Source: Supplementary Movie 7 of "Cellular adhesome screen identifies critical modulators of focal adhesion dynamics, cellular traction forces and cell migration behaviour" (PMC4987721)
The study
The authors silence adhesion-related genes in human MCF7 breast cancer cells, and examine focal adhesions, cell migration and the forces cells exert on their substrate.

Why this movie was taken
It is one of five traction force movies (mock control and four knockdowns); by the supplement's order this one is the HIPK3 knockdown (a protein kinase). The cells are MCF7-IGF1R (overexpressing the IGF1 receptor), carrying mCherry-LifeAct, which labels actin (red). They sit on a hexagonal array of flexible silicone pillars, 2 µm wide and 4 µm centre to centre, stamped with fluorescent fibronectin; the regular dots are the pillars (the paper does not explain the blue and green colours). White arrows give the direction and size of the force calculated from each pillar's bending, with about 2 nN precision. Single panel, confocal, one frame every 5 min, clock 0 to 395 min, after serum starvation and stimulation with IGF1. Scale bars 10 µm and 20 nN (arrow length).

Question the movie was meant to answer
How do the shape of HIPK3-knockdown cells and the forces they apply to the pillars behave over time under IGF1?

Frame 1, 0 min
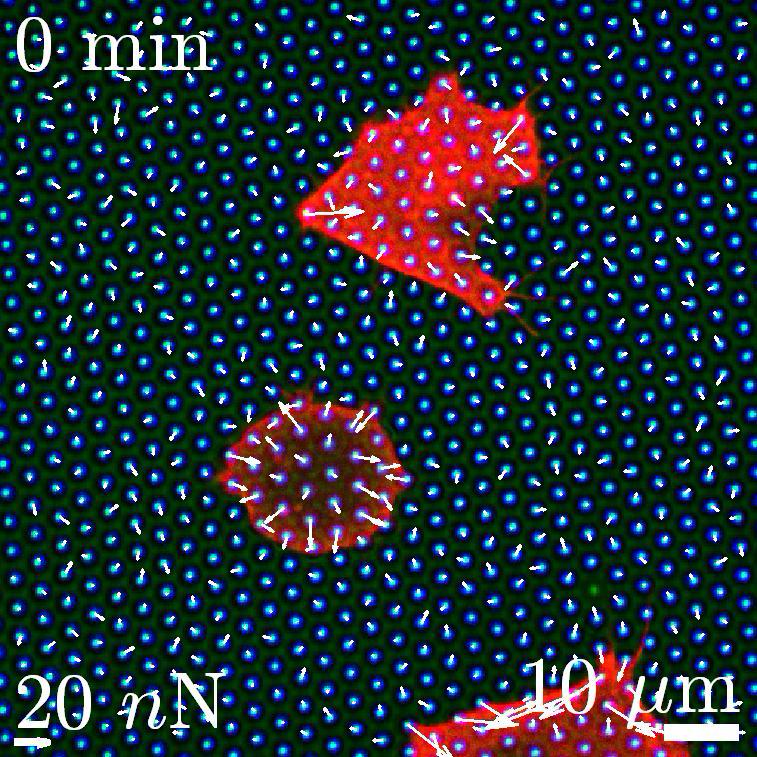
These MCF7 breast cancer cells grip a bed of flexible fibronectin-capped pillars. Normally, integrins bind the fibronectin and couple through focal adhesions to actin, and myosin II pulls on that actin, bending pillars toward the cell centre. IGF1 receptor signalling, through PI3K and Rac in other work, promotes protrusion and adhesion turnover. The movie probes how cells depleted of the kinase HIPK3 (presumably this condition) shape themselves and pull during IGF1 stimulation.

At clock zero, the three cells are in different states. The upper one is spread and angular, with LifeAct-labelled actin throughout, a concave edge between two arms and thin filopodia or retraction fibres at their tips. It concentrates traction at its corners, where pillars bend inward, by roughly 33 nN at the most pointed one, while those under its middle barely deflect. The rounder cell has dim central actin and a brighter rim; a few edge pillars bend inward, but most of the deflected ones inside them bend outward. They may be drawn toward the cortical actin or pushed by the cell body. In the paper's RAC2-knockdown movie, however, a rounded cell drifting over the array carries a ring of outward arrows with it, so an apparent shift caused by a thick, rounded body is also possible. The partly visible third cell pulls hard along its edge. Cell-free pillars also carry short, randomly oriented arrows, so only longer or coordinated ones are safely read as traction. One frame cannot show direction of migration.

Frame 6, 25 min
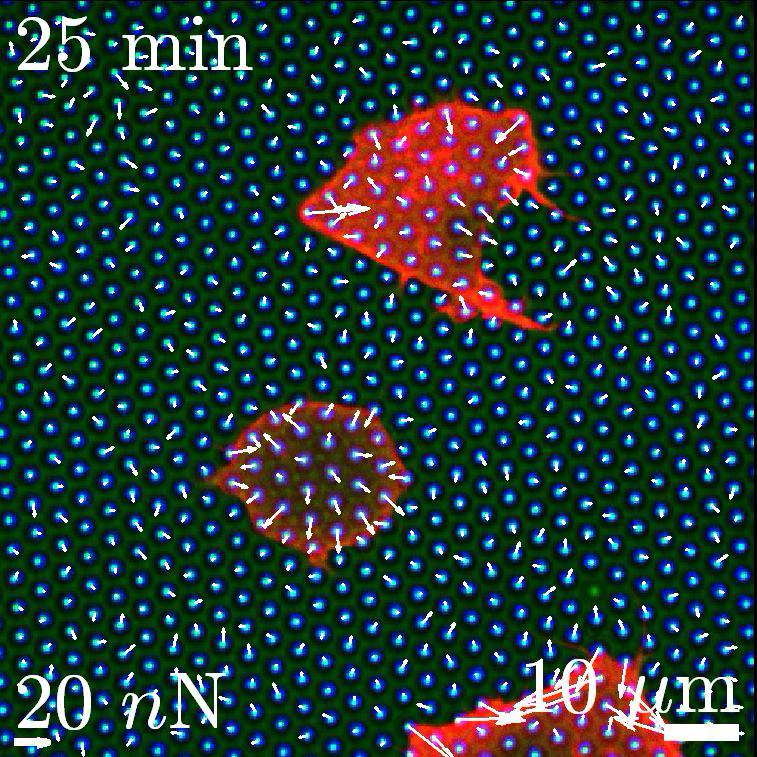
The upper cell holds its grip at fixed corners while the edges between them probe and give way. Its pointed corner stays put and keeps bending its pillar inward at roughly 30–35 nN, so adhesion and contractile load probably balance there. The lower arm, by contrast, cycles within minutes: it shortens, swells into an actin-rich tuft with spiky filopodia by 15 min, pulls back by 20 min, then extends again. Pillars under this tip bend little, suggesting Rac- or formin-driven actin bursts on young adhesions that rarely mature enough to carry load. This makes active filopodia likelier there than retraction fibres alone.

Meanwhile, the cell's top peak withdraws about 4 µm into a smooth arc, and a pillar beneath that edge now bends inward more strongly, so contraction probably outpaces protrusion there. The rounder cell's body barely moves, but by 25 min it has put out a short process, about 3 µm long, from its lower edge. Its outward arrows persist, so they are not random noise, though their cause remains unclear. No cell has clearly migrated.

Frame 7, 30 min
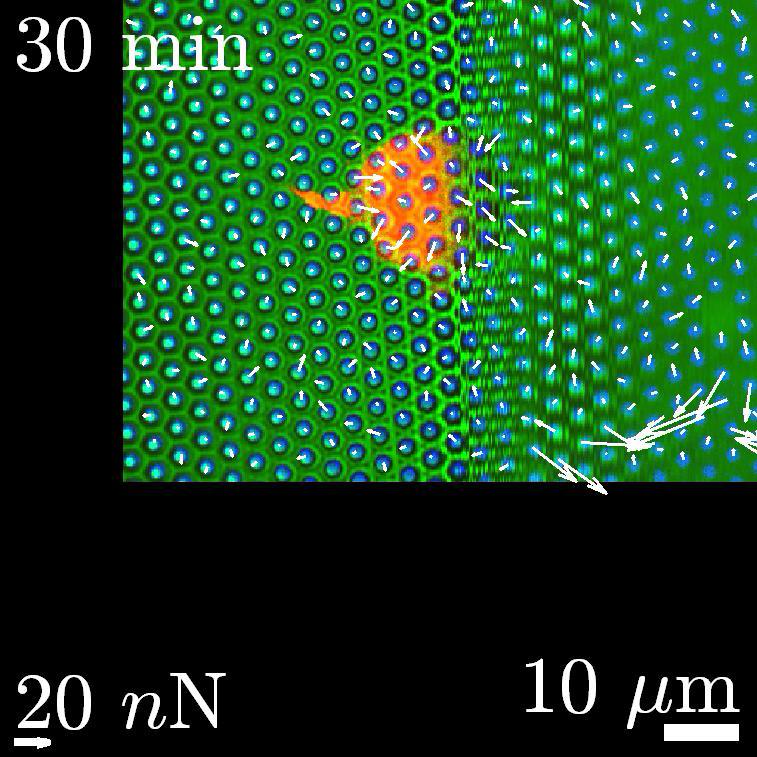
The rounder cell, until now nearly static, appears to have sent out an actin-rich arm from its left tip. After correcting for a whole-field jump that leaves the same pillars in new places, its body outline is unchanged where it can be seen. The LifeAct-labelled spike, however, reaches about 5–6 µm beyond the earlier tip. Polymerising actin bundles could drive this within five minutes, and Rac or formins are plausible drivers. The pillars under the arm barely deflect, so its adhesions are probably young, while the pillar at its base still bends inward about as before. A focus change may have revealed part of a pre-existing thin process, and the brighter actin may be an imaging effect.

The cell's outward arrows also persist. The disrupted scan hides the third cell's actin, so its similar force arrows are weak evidence of steady pulling. The upper cell is almost entirely out of view.

The jolt should not be read as the moment of IGF1 addition: the mock-control movie has the same kind of disrupted frame at other clock times (200 and 260 min), so a disturbance of stage or focus is likelier.

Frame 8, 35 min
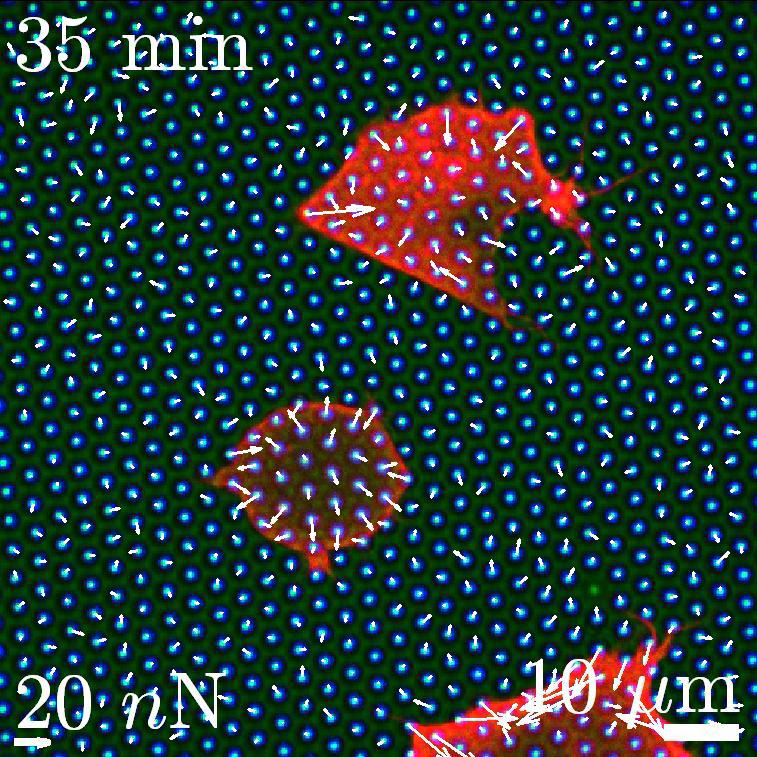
The cells come through the disturbance with their grip intact, so it did not reset their adhesion or contractility. The upper cell, back in view, still bends its pointed-corner pillar inward by roughly 38 nN and keeps its rounded top under inward tension. One of its arms ends in a dense actin tuft with long filopodia, while nearby pillars barely bend, as expected if polymerisation there outstrips mature adhesion. The third cell's strong edge forces match the previous pattern on the same pillars, now with its actin-rich, spiky edge visible, so that pulling was real and steady.

The rounder cell's long arm is gone, leaving a short left tip. Either it retracted about 6 µm within five minutes or, perhaps likelier given the altered focus, it was an out-of-plane process, so the earlier extension should be treated as doubtful. The cell does keep a short actin-rich process at its lower edge, now about 4 µm long. A few of its rim pillars bend inward while many neighbours bend outward, either because both are drawn toward cortical actin or because the thick cell body shifts their image. No cell shows an obvious burst of spreading.

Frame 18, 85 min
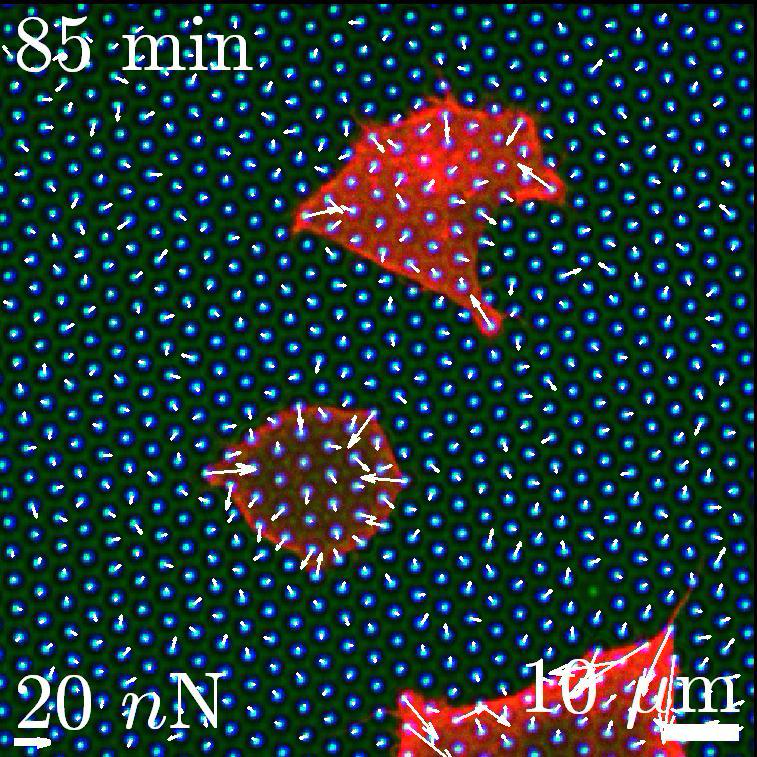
The cells are turning exploratory tips into load-bearing corners. In the upper cell, both arms go through repeated bursts of LifeAct-labelled actin and withdrawal, the last at about 60 min in the right arm and 75 min in the lower one. Load builds between and through these bursts: the right arm's end pillar rises from about 8 nN at 45 min to 25 nN at 75–85, and the lower arm's from about 5 nN at 60 min to 15–20 nN. By 85 min both tips are compact. Integrin adhesions there have probably coupled to myosin-tensed actin and strengthened, so the earlier idea that these tips rarely carry load holds only for about the first hour. The lower arm's tuft at 75 min grows from a tip already under load. Meanwhile, the old pointed corner relaxes from about 38 to 25 nN, suggesting that the cell now shares tension among more anchors.

The rounder cell changes similarly: its outline becomes more angular, and pillars at its left tip, right corner and upper corner now bend inward by about 25 nN, while outward deflections weaken, as they would if the cell flattens. The third cell condenses its spiky edge into a strongly pulling corner. No cell body clearly translocates. IGF1 could promote this remodelling, but this movie alone cannot separate its role from that of HIPK3 loss.

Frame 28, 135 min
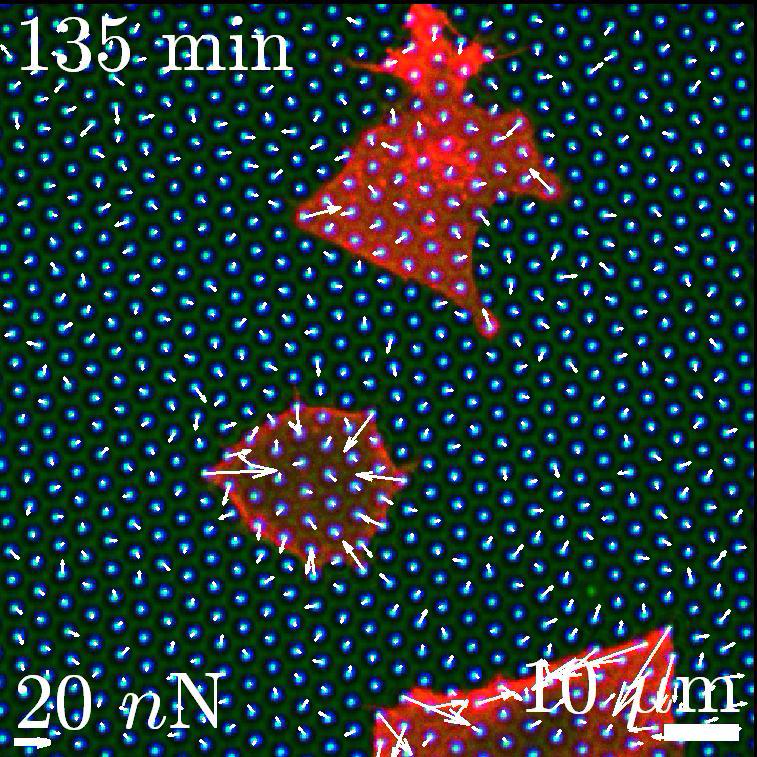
The upper cell now concentrates its exploration at one site, the top edge, while its other corners stay anchored. From that edge it pushes out an actin-rich arm by 95 min that is at least 12 µm long by 100, where it leaves the field, with branching, spiky filopodia. At 105 min the arm has slimmed and two pillars beneath it briefly bend, one of them back toward the body by about 16 nN; by 110 the arm is a short peak and the pillars are released. It regrows by 115–120, withdraws by 125, and by 135 ends in a broad, spiky head. Repeated outgrowth from one place suggests locally persistent Rac- or formin-driven polymerisation. Its adhesions carry load only for minutes, so contraction may have pulled the arm off them. The inward pull at the arm's base has faded, and the cell body has not followed, so this is probing, not migration. LifeAct dims in the body when the head brightens, possibly from display scaling.

The rounder cell instead builds tension: its left tip rises from about 25 to nearly 40 nN, and its lower edge now pulls inward, consistent with adhesion strengthening under myosin load. The third cell loses its long thin fibre and spreads about 3 µm at its left corner while pulling strongly.

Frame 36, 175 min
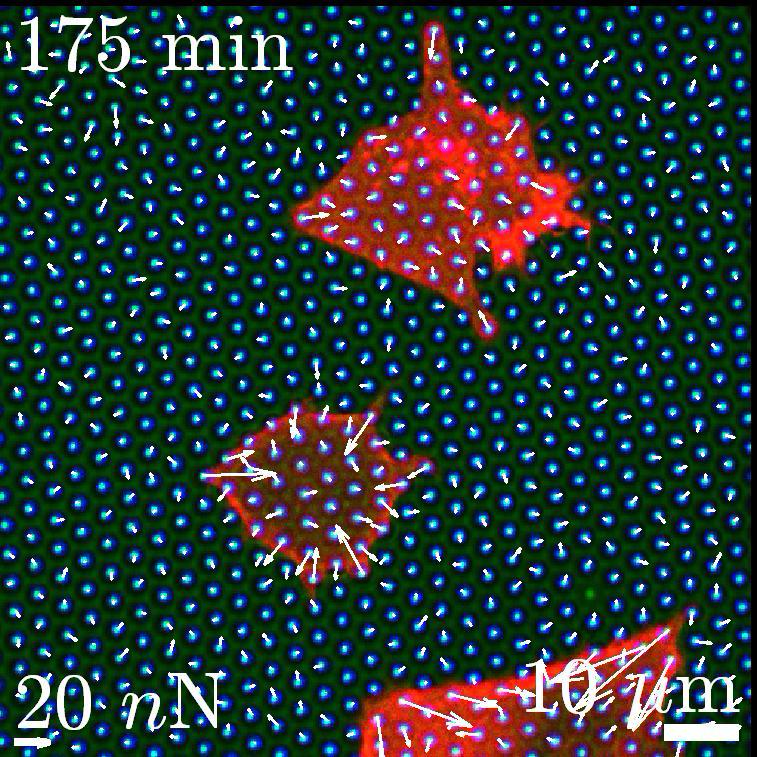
The upper cell converts its unstable top arm into an anchor and moves its exploration elsewhere. The arm shortens by 140 min and regrows by 150. It then loses its spiky head and settles into a slender process, whose end pillar bends inward by about 22 nN at 155–165 min and still 18 nN at 175. Its adhesions have probably now coupled to myosin-tensed actin and hold for longer than before.

Meanwhile, the concave edge between the right and lower arms sprouts small spikes by 160 min and fills with a broad, LifeAct-rich, spiky lamella by 170–175. Pillars beneath it barely bend, consistent with Rac-driven polymerisation on young adhesions. The far left corner keeps its position and grip, though at about 20 nN, so this is local spreading rather than migration.

The rounder cell extends its right corner about 3 µm, sharing the load there between two pillars, and pulls harder at its lower right, from about 18 to 30 nN. The third cell keeps pulling strongly while extending a thin tip from its right corner and advancing its left edge by about 2–3 µm.

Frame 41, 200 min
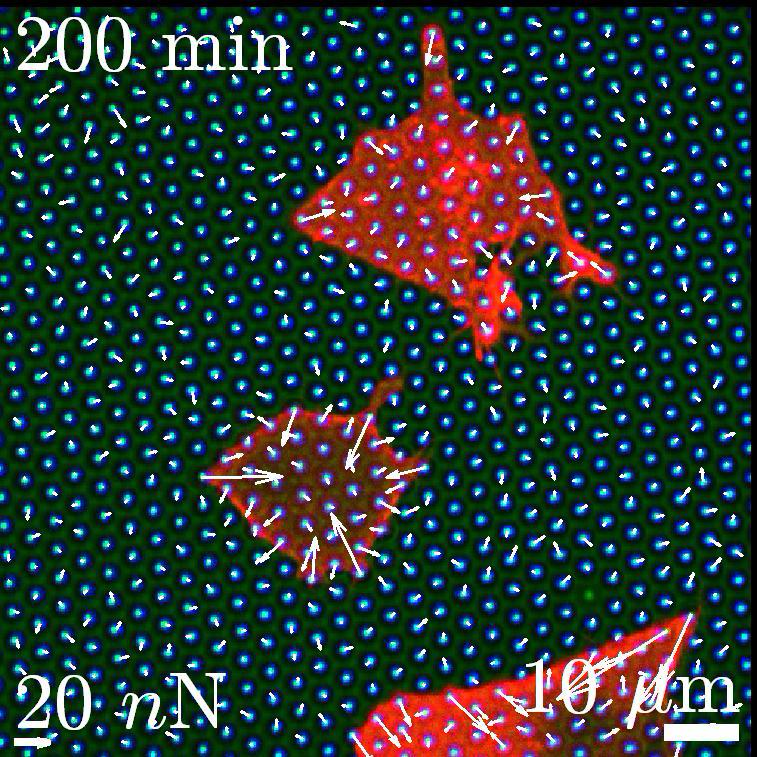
The upper cell trades its broad right lamella for a new arm, with contraction preceding protrusion. By 180 min the lamella has collapsed to a smoother edge, and by 185 its corner pillar bends inward by about 20 nN. From 195 a spiky, LifeAct-rich arm leaves this loaded corner, reaching roughly 12 µm by 200 min while the corner's pull eases slightly. An adhesion strengthened by contraction may have given polymerisation a foothold. The lower arm shows a different order: its tip pillar eases from about 13 nN at 175–180 min to 8–9 nN by 190, and only then, between 195 and 200, does the tip burst into an actin tuft. There, loss of tension comes before protrusion, and a load-bearing anchor reverts to exploring. The top arm briefly lengthens with a spiky head, then slims again, holding nearly 20 nN. The left corner stays fixed, so this is still not migration.

The rounder cell tightens modestly, its left tip now pulling about 45 nN, and extends a thin process from its upper-right corner. The third cell's thin right tip now bends its own pillar strongly, as expected if new adhesions there have matured.

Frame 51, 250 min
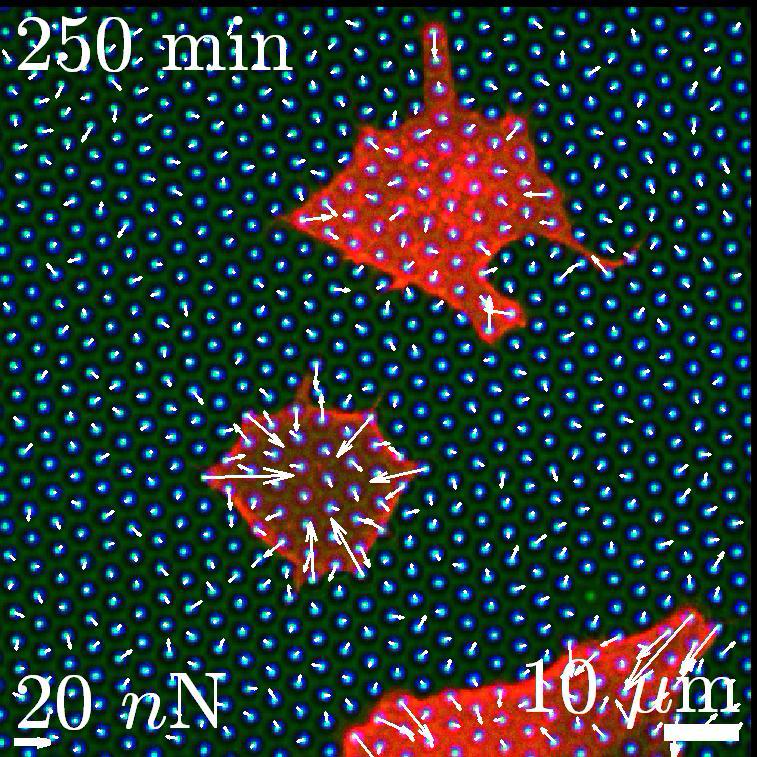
The cells consolidate their exploratory tips into anchors. In the upper cell, the lower arm's actin tuft, largest at 205 min, condenses by 210 into a compact foot whose two end pillars bend inward by about 17–23 nN until 250, consistent with young adhesions coupling quickly to myosin-tensed actin. The right arm thins to a fibre by 205, regrows a branched, spiky head at 215–220, then thins again, yet it keeps tugging its end pillar at about 12–17 nN, so load-bearing does not require a thick protrusion. The top anchor is not settled: it shrinks to a short peak at 205–210, regrows by 215 with a spiky head by 220, then slims and pulls again.

The rounder cell becomes a many-cornered polygon. Its left tip nears 50 nN, its right corner rises from roughly 22 to 31 nN, and a new upper-left corner loads from almost nothing to about 27 nN, balancing contraction around the rim. The third cell advances its right corner about 3 µm, relaxing an inner pillar while newly pulling one further out, probably by adhesion turnover.

All three cells have also spread since the start. By 250 min the upper covers about 750 µm² (from about 610), the rounder about 450 (from 395), and the third roughly twice its original visible area. Their bodies have not moved away, so they are enlarging their footprint rather than migrating.

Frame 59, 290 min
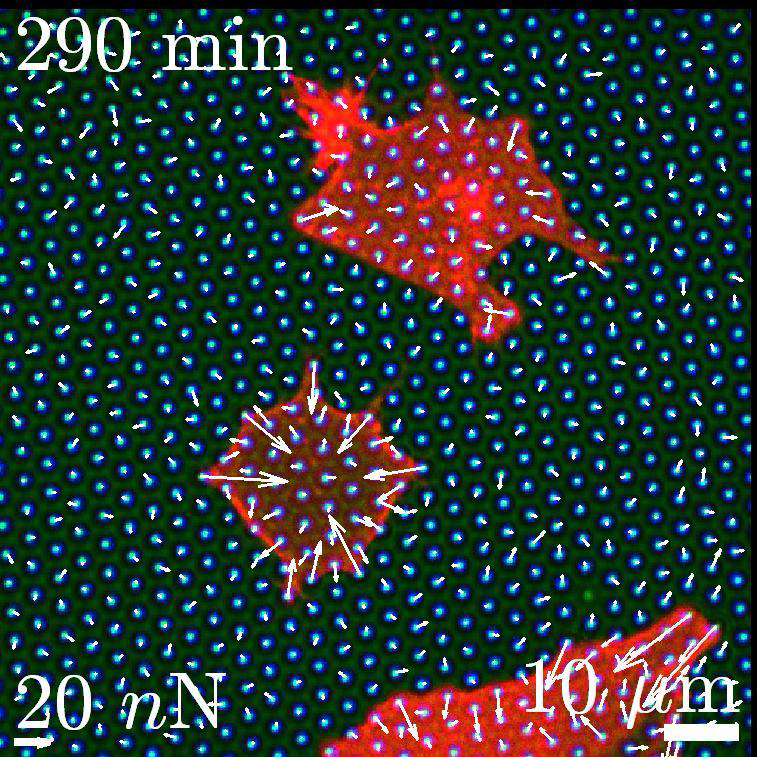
The upper cell lets go of its top anchor and starts exploring from other corners. The top arm shortens at 260 min, regains an actin-rich head around 265 and is still long at 275, but by 285–290 it has shrunk to a short peak and its former end pillar is released. The right arm revives twice: it carries a LifeAct-rich head at 255–265 min and a branched, spiky tuft at 280, and each shrinks back while the end pillar stays bent by about 10–16 nN. Meanwhile, the upper-left shoulder brightens by 285, then throws out a spiky, LifeAct-rich tuft about 12 µm long by 290. Its pillar had pulled at a steady 10–13 nN beforehand and slackens to about 5 nN as the tuft appears, so this tuft starts from an existing anchor but without a clear rise in load. Rac- or formin-driven polymerisation is plausible there. Pillars under the tuft barely bend. Losing one arm while growing another suggests competition for actin or membrane, though this is speculative.

The rounder cell pulls harder on its top process, from about 15 to 28 nN, and shifts load onto a new lower-left tip while a neighbouring pillar partly relaxes. The third cell spreads about 3 µm at its left edge. The cell bodies still stay put.

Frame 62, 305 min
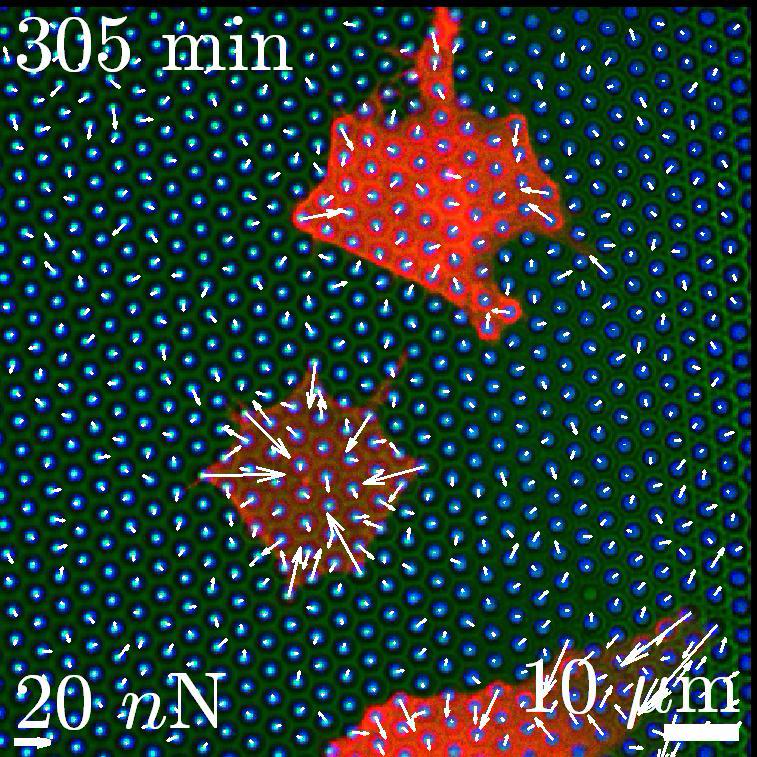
The upper cell redirects its actin-rich protrusion from its left shoulder to its top peak, so the top site was abandoned only briefly. By 295 min the spiky tuft has become a LifeAct-rich bridge arching toward the peak over uncovered pillars. By 300 the bridge thins while the top arm grows, and by 305 only strands remain beside a thick arm running out of view. The tuft probably swept sideways and fused with the peak rather than simply retracting, with continued Rac- or formin-driven polymerisation there. The shoulder left behind sharpens and pulls its pillar inward by about 15–18 nN, again coupling withdrawal to contraction.

Tension also returns to the right corner, rising to about 16 nN, while its fibre still tugs its end pillar. The rounder cell holds its left tip near 46 nN and its top pull near 26–28 nN. From its upper-right corner it sends a thin process toward the upper cell, about 9 µm long at 300 min, while the pull at that corner changes little. The third cell's strong pulling persists; its corner's dimming LifeAct probably reflects uneven focus, not actin loss.

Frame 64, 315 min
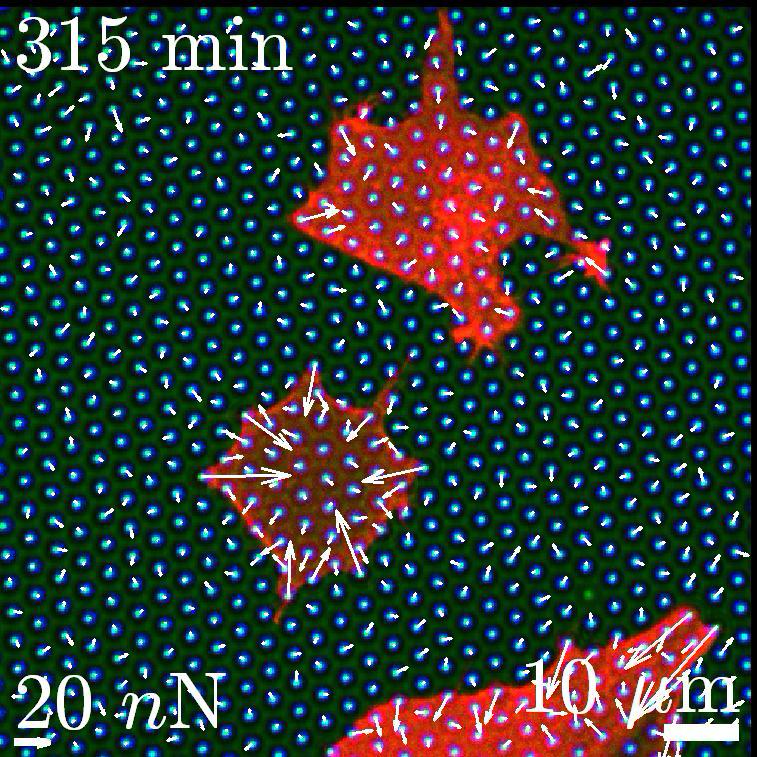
The upper cell now switches protrusion from its top arm to its right and lower ends. The thick top arm tapers to a thin, dim spike by 315 min. Meanwhile the right fibre, slightly thicker at its base by 310, carries a LifeAct-rich, spiky tuft at its far end by 315. That end pillar stays bent inward by about 12–15 nN, so the tuft grows at an adhesion already under load. Rac- or formin-driven polymerisation at this foothold is plausible, fed through the thin process or assembled locally. The right corner behind it eases from about 20 to 13 nN, perhaps as tension redistributes.

The lower foot stays compact at 310, then sprouts filopodia by 315 while one of its two end pillars relaxes, again reverting from anchor to explorer.

The rounder cell keeps its balanced pull, with its left tip near 50 nN, and extends a thin process past its loaded lower-left tip. The third cell's corner regains its LifeAct signal while pulling strongly, supporting uneven focus as the cause of the earlier dimming.

